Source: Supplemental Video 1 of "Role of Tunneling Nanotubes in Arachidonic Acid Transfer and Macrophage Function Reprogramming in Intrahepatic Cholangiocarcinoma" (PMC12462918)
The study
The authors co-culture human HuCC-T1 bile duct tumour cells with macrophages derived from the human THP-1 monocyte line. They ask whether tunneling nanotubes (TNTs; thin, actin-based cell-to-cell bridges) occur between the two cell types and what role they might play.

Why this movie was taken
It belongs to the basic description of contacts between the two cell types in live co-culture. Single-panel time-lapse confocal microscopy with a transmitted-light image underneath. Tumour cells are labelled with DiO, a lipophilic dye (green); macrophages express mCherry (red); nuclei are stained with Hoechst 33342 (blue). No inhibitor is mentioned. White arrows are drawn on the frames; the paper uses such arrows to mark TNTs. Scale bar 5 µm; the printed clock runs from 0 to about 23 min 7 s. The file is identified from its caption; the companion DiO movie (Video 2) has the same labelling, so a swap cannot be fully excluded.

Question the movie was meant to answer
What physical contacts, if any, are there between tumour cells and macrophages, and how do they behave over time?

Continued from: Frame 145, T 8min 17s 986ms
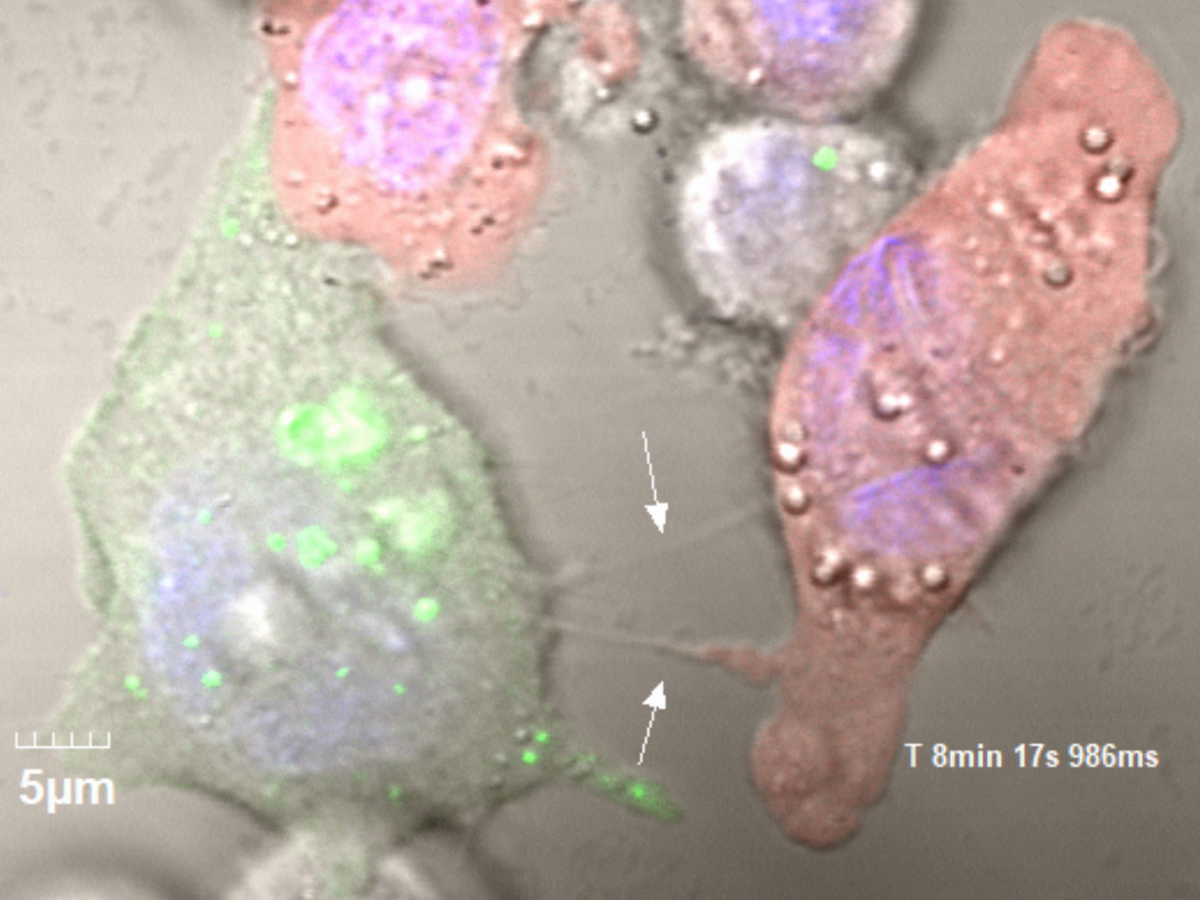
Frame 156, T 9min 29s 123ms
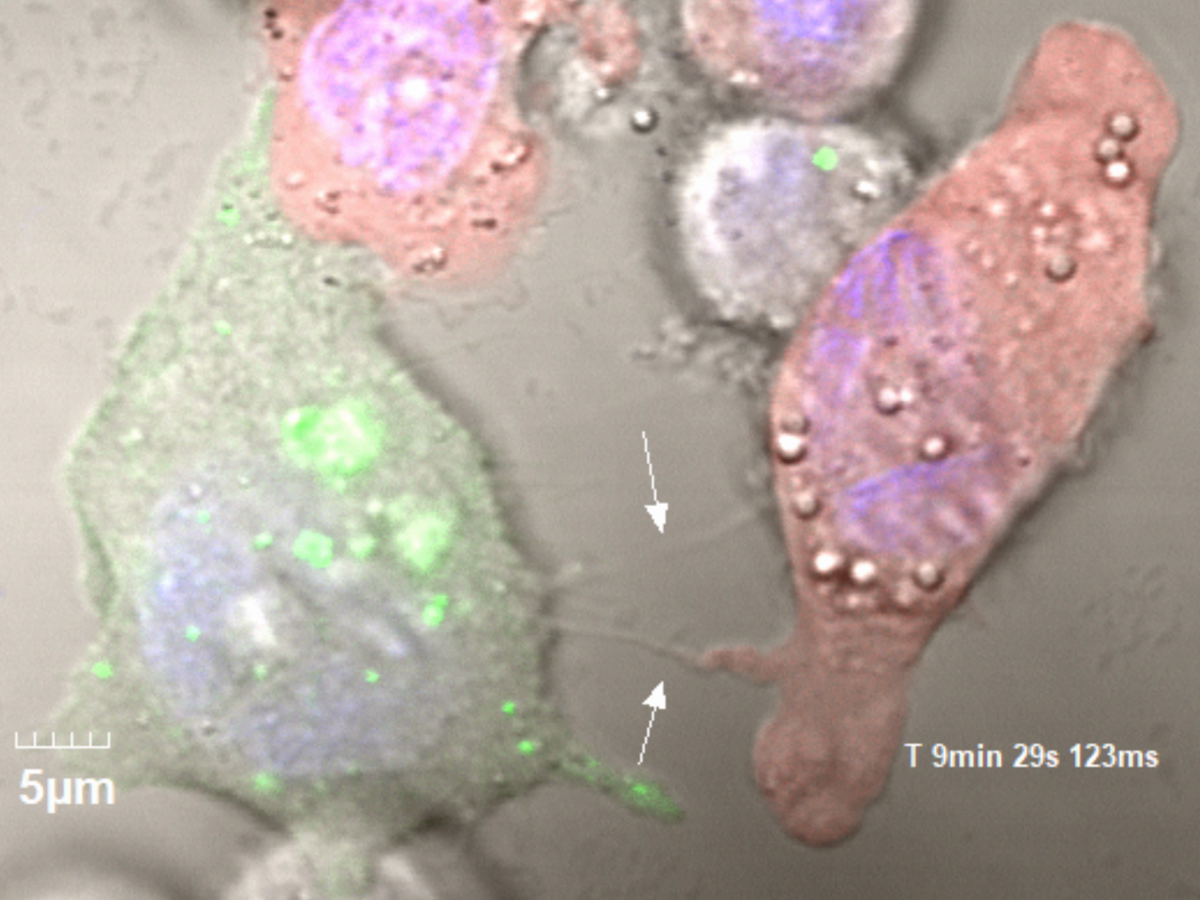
The macrophage and tumour cell remain connected, and the lower bridge changes shape at the macrophage end. Its mCherry-containing root, a smooth taper until now, becomes blunter and more compact, and the thin stretch sags where it meets it. The gap there has begun to narrow, by about 0.2 µm over this interval as the macrophage's near edge shifts toward the tumour cell, so the new slack may come partly from cell movement, with remodelling of the root or a change in tilt as other contributors. The upper bridge fades midway again with both ends still in place, consistent with the earlier focus changes.

The tumour cell continues to draw material back from its free-ending spike. A DiO-positive spot at the spike base appears to move about 2.5 µm inward within one 36 s step, then pauses, as expected for stop-and-go transport. At the opposite side, another spot moves about 2 µm outward over two smaller steps, so cargo direction varies locally rather than being set by the bridges.

The macrophage's upper droplets close into a chain, mainly in the second step, and its edge folds shrink, probably as ruffles flatten. No DiO spot is visible in either bridge.

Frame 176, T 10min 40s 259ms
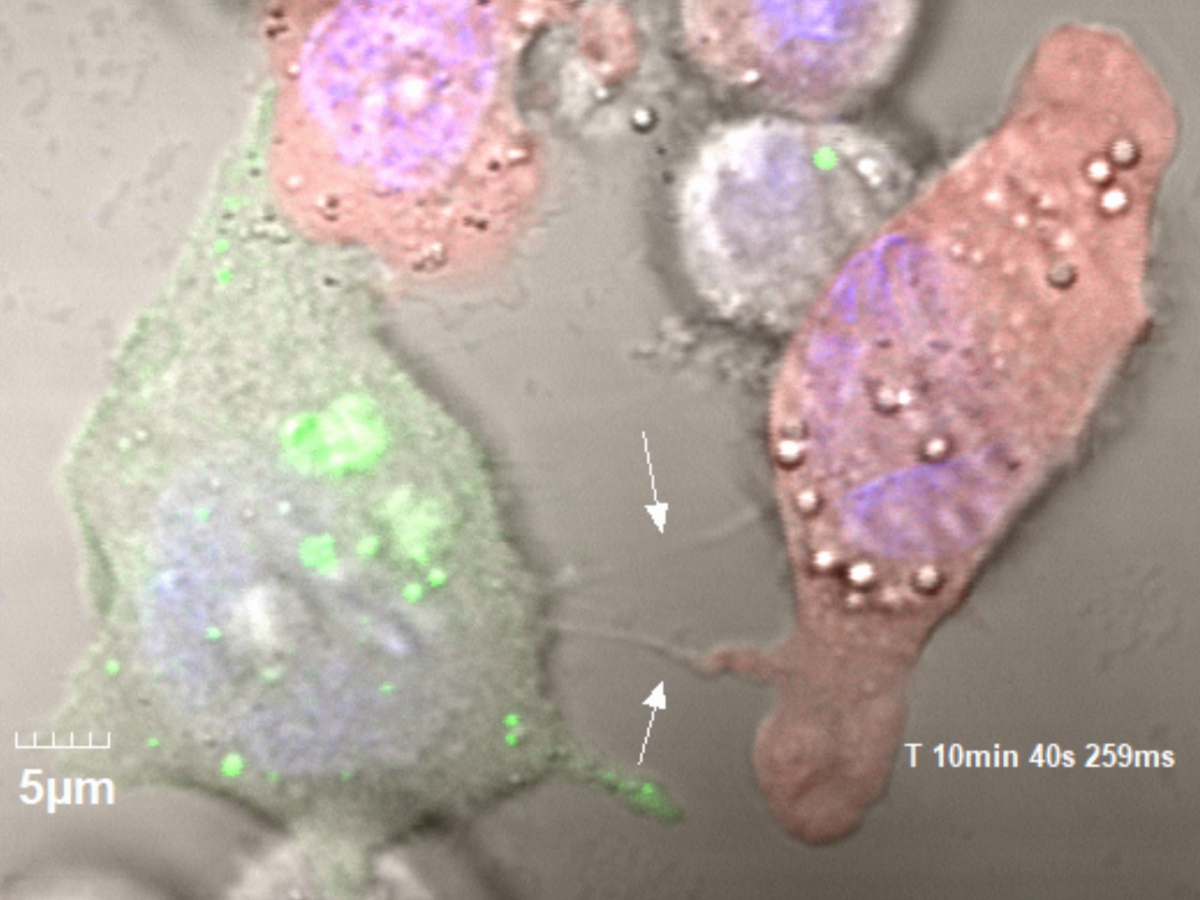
The tumour cell and macrophage stay linked by both bridges across an unchanged gap, and the slight slack at the macrophage's mCherry-containing root remains. The upper bridge is still faint midway with its ends in place.

In the tumour cell, some DiO-positive material now appears to move into the tapered arm that touches the second macrophage. One spot may advance about 2.5–3 µm over two steps, leaving a short row of spots in the arm, although focal entry is possible. These spots stay on the tumour cell's side, so this shows supply to a contact site, not transfer. Near the spike base, two spots draw from about 2 to 1 µm apart in the first step and remain paired, probably tethered or sharing a track. Another spot at the cell base shifts about 2 µm toward the far edge, then pauses.

The macrophage's upper droplet chain opens in the first step and regroups as a triangle about 1.5 µm farther inward, so the chain was transient. No DiO spot is visible in either bridge.

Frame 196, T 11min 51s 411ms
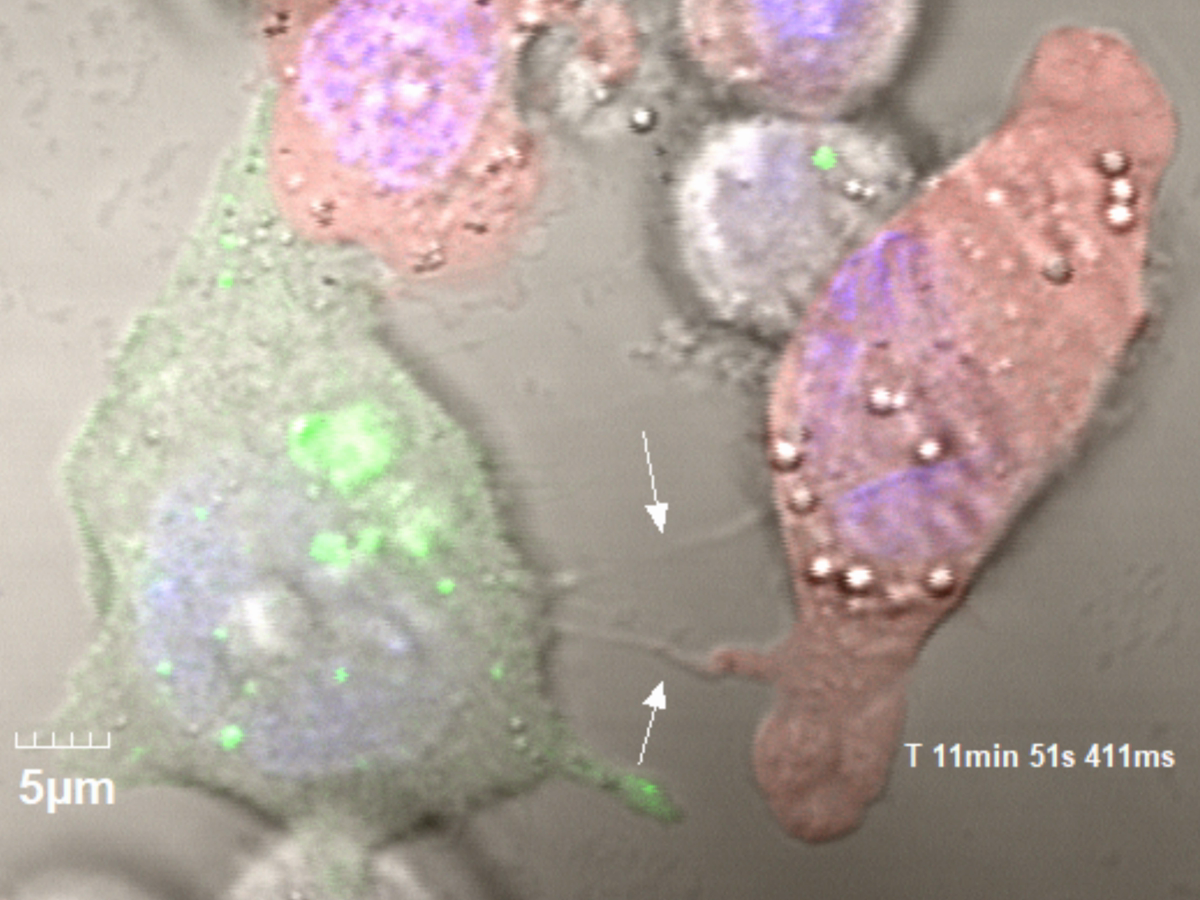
The tumour cell and macrophage keep both bridges across an unchanged gap. The macrophage's mCherry-containing root hardly changes, and the upper bridge is still faint midway, so contact remains steady while cargo inside each cell moves.

In the tumour cell, a DiO-positive spot near the far edge, opposite the bridges, appears to travel about 2.5–3 µm inward over two similar steps, consistent with microtubule transport toward the cell centre. The pair near the spike base did not stay together: both spots are gone, and a single one now lies about 3 µm farther into the cell. It may be one of them continuing its return, or a different body entering focus. The row in the arm touching the second macrophage barely advances, so that supply has probably paused.

The macrophage's upper droplets reopen from a triangle into a chain near its edge, progressively over both steps. This reversible regrouping suggests local jostling rather than directed delivery. No DiO spot is visible in either bridge.

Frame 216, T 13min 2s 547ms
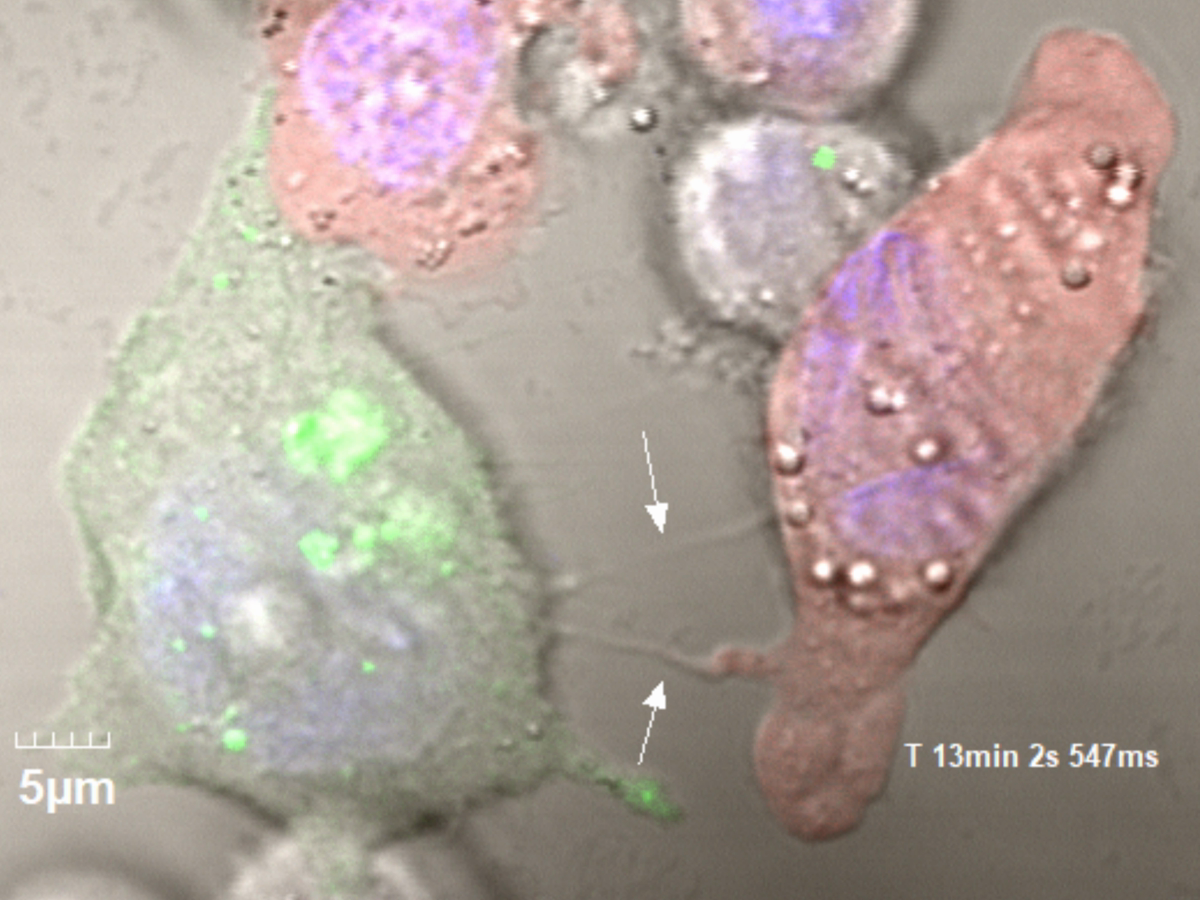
The tumour cell and macrophage keep both bridges across an unchanged gap, and the macrophage's mCherry-containing root holds its shape and slight slack. The upper bridge is a little clearer near the macrophage, probably a focus effect, so there is no sign of growth or retraction.

The tumour cell continues sorting DiO-positive cargo. A spot beside the juxtanuclear cluster appears to draw about 1.5–2 µm into it in the first step, then lies at its edge, consistent with transient docking. The spot thought to be returning from the free-ending spike is no longer visible, so its path cannot be confirmed. In the arm touching the second macrophage, a short streak replaces part of the row, perhaps a stretched or moving endosome, but stays on the tumour cell's side.

The macrophage's upper droplets close from a chain into a cluster, then spread again, while a neighbouring droplet shifts about 1 µm toward the edge. Surface relief or vesicles there become more prominent, possibly from local membrane remodelling or focus. No DiO spot is visible in either bridge.

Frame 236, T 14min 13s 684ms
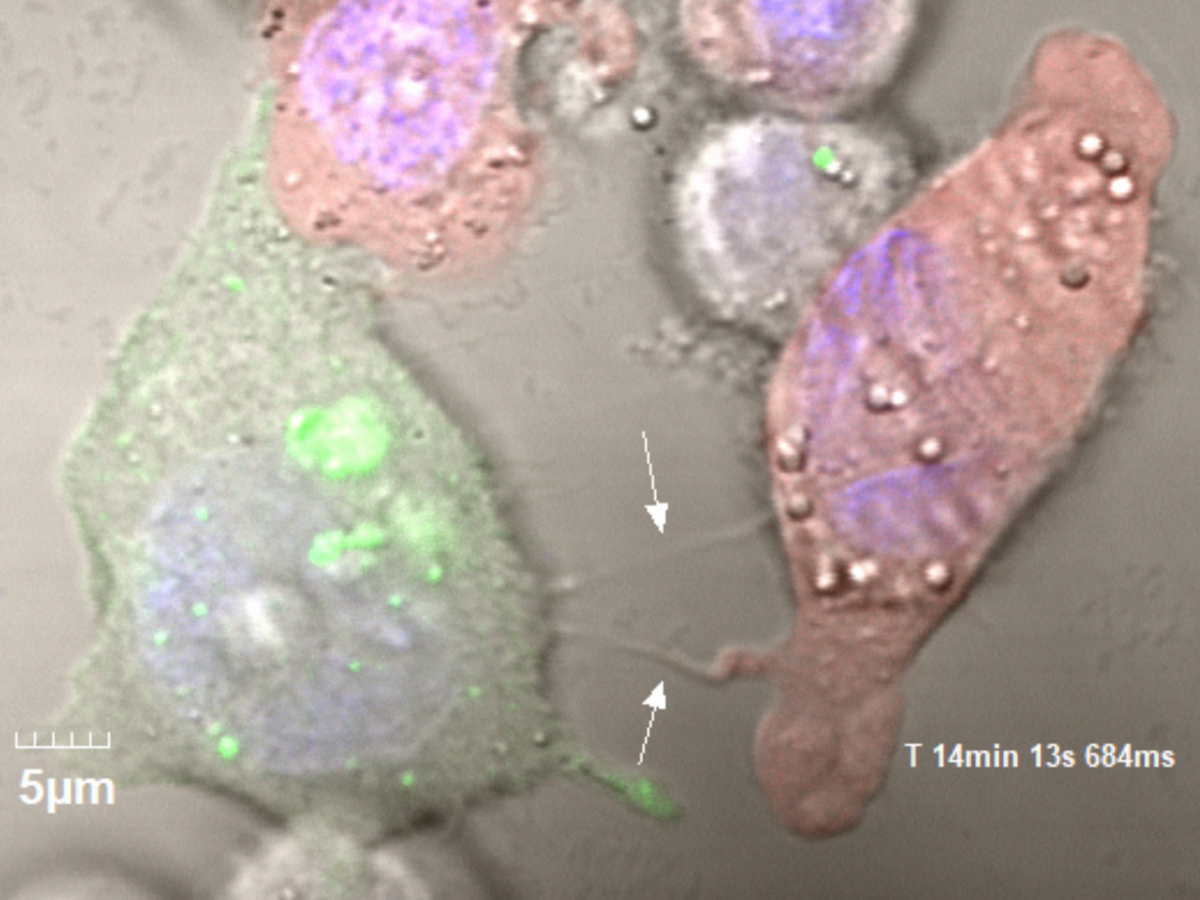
The tumour cell and macrophage still hold both bridges, but the lower one bends further. Its mCherry-containing root shortens slightly and hooks, and the thread dips more deeply beside it over both 36 s steps, while the stretch nearest the tumour cell fades. The macrophage's near edge has crept forward until the gap at this root is about 0.6 µm narrower than at its widest, around 6 min. That is enough to let a 12 µm thread sag by more than 1 µm, so cell movement could supply the slack without active bending, although actin remodelling at the root may shape the hook. A tilt could explain the fading, and no free end shows detachment.

In the tumour cell, separate DiO-positive bodies beside the nucleus gather into an elongated chain in the first step, probably by tethering, since they remain lumpy. A spot appears about 4 µm inside the bridge-facing margin, by transport or focal entry. The streak in the arm disappears with no DiO gained by the second macrophage, so supply there was not sustained.

The macrophage's upper droplets reopen into a chain, again reversible. In the rounded cell, two refractile vesicles close on its DiO-positive body by roughly 1 µm, perhaps docking. No DiO spot is visible in either bridge.

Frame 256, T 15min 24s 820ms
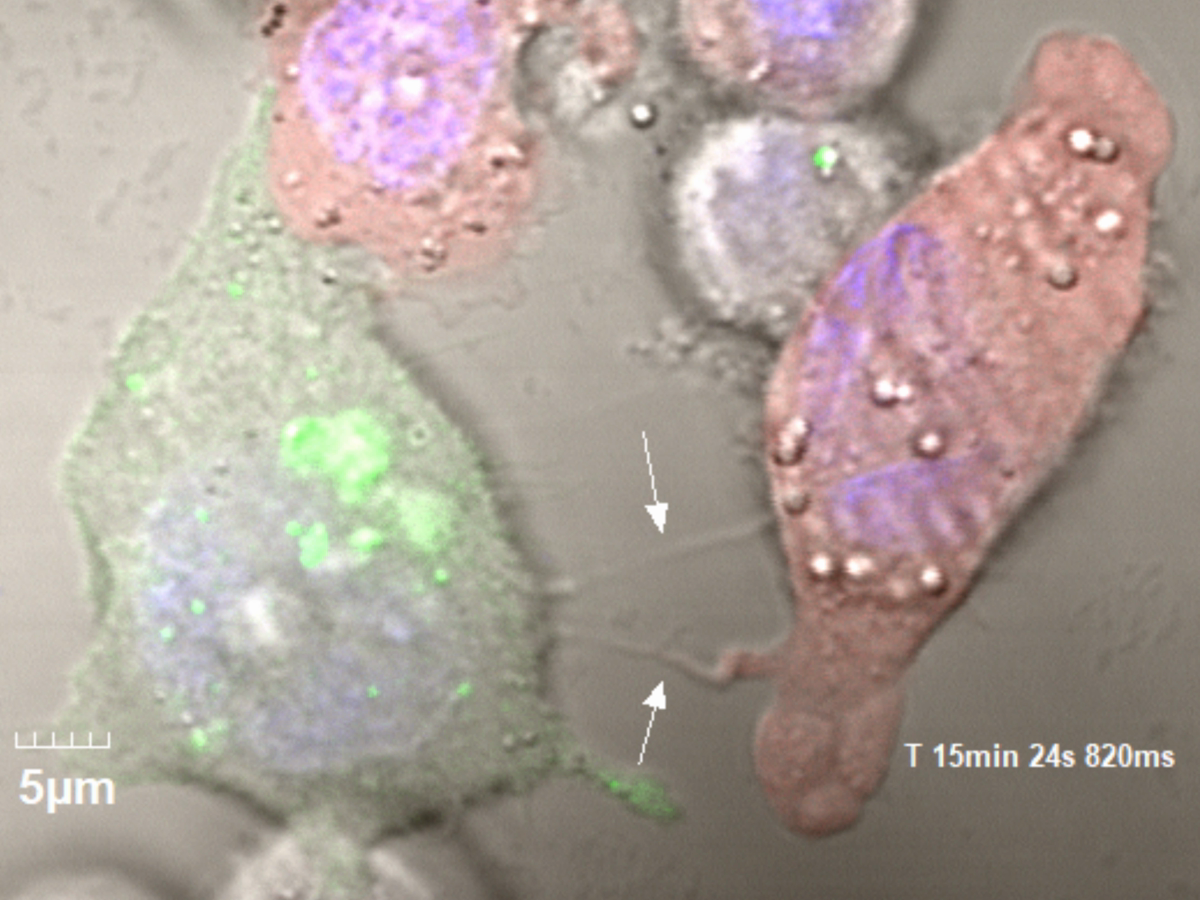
The macrophage and tumour cell keep both bridges across an unchanged gap. The lower bridge's tumour-side stretch can be followed again while its mCherry-containing root remains hooked, so the fading was probably tilt, and the bend a separate, lasting change in the root. The upper bridge can now be traced almost the whole way across.

In the tumour cell, the DiO-positive chain beside the nucleus starts to break up in the first 36 s step and becomes a looser group of bodies in the second, which favours transient tethering over fusion. The large juxtanuclear body above it becomes lobed toward this group, perhaps by separation of clustered endolysosomes. A spot also appears near the far margin, by outward transport or focal entry.

In the macrophage, one droplet leaves the upper chain in the first step, apparently moving 2–3 µm inward, while the other two stay together. The end of the macrophage beyond these droplets begins to divide into lobes as it draws back, probably through local contraction or ruffling. In the rounded cell, a refractile vesicle comes to overlap the DiO-positive body in the second step, consistent with docking. No DiO spot is visible in either bridge.

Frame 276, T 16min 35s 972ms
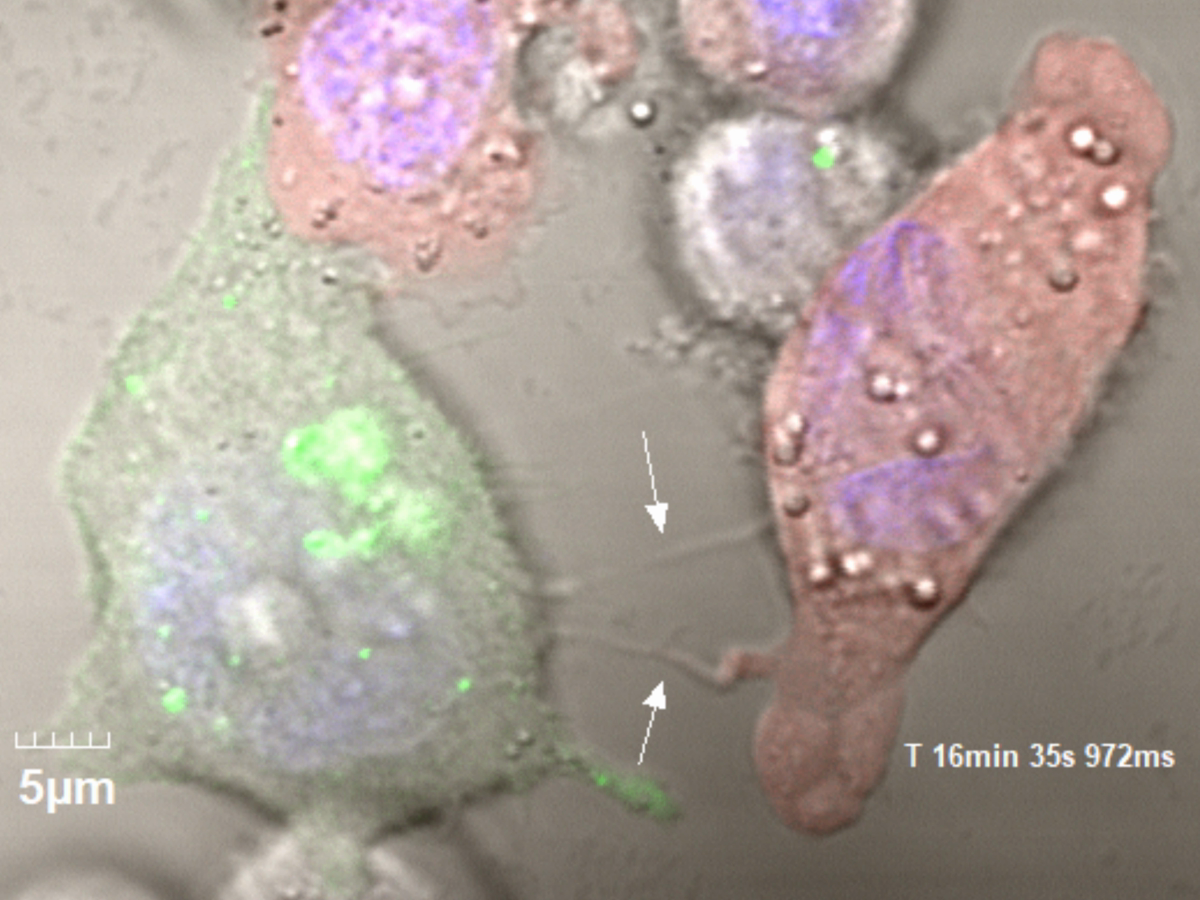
The tumour cell regathers its DiO-positive compartments while both bridges stay attached across an unchanged gap and the macrophage's mCherry-containing root remains hooked. In the second 36 s step, the loose bodies beside the nucleus join into a lumpy, nearly continuous band reaching the large juxtanuclear body. Such repeated gathering and dispersal fits reversible endolysosomal clustering, although focal overlap could exaggerate it.

Near the far side of the nucleus, a DiO spot first looks stretched or doubled, then lies about 2 µm along the nuclear margin, leaving a fainter spot behind. It may have moved on a microtubule or separated from a neighbour.

The macrophage droplet that had moved inward returns about 1–1.5 µm toward its former partners over both steps, so that departure was not sustained. In the rounded cell, the refractile vesicle shifts off the DiO-positive body in the first step, so any docking was brief. No DiO spot is visible in either bridge.

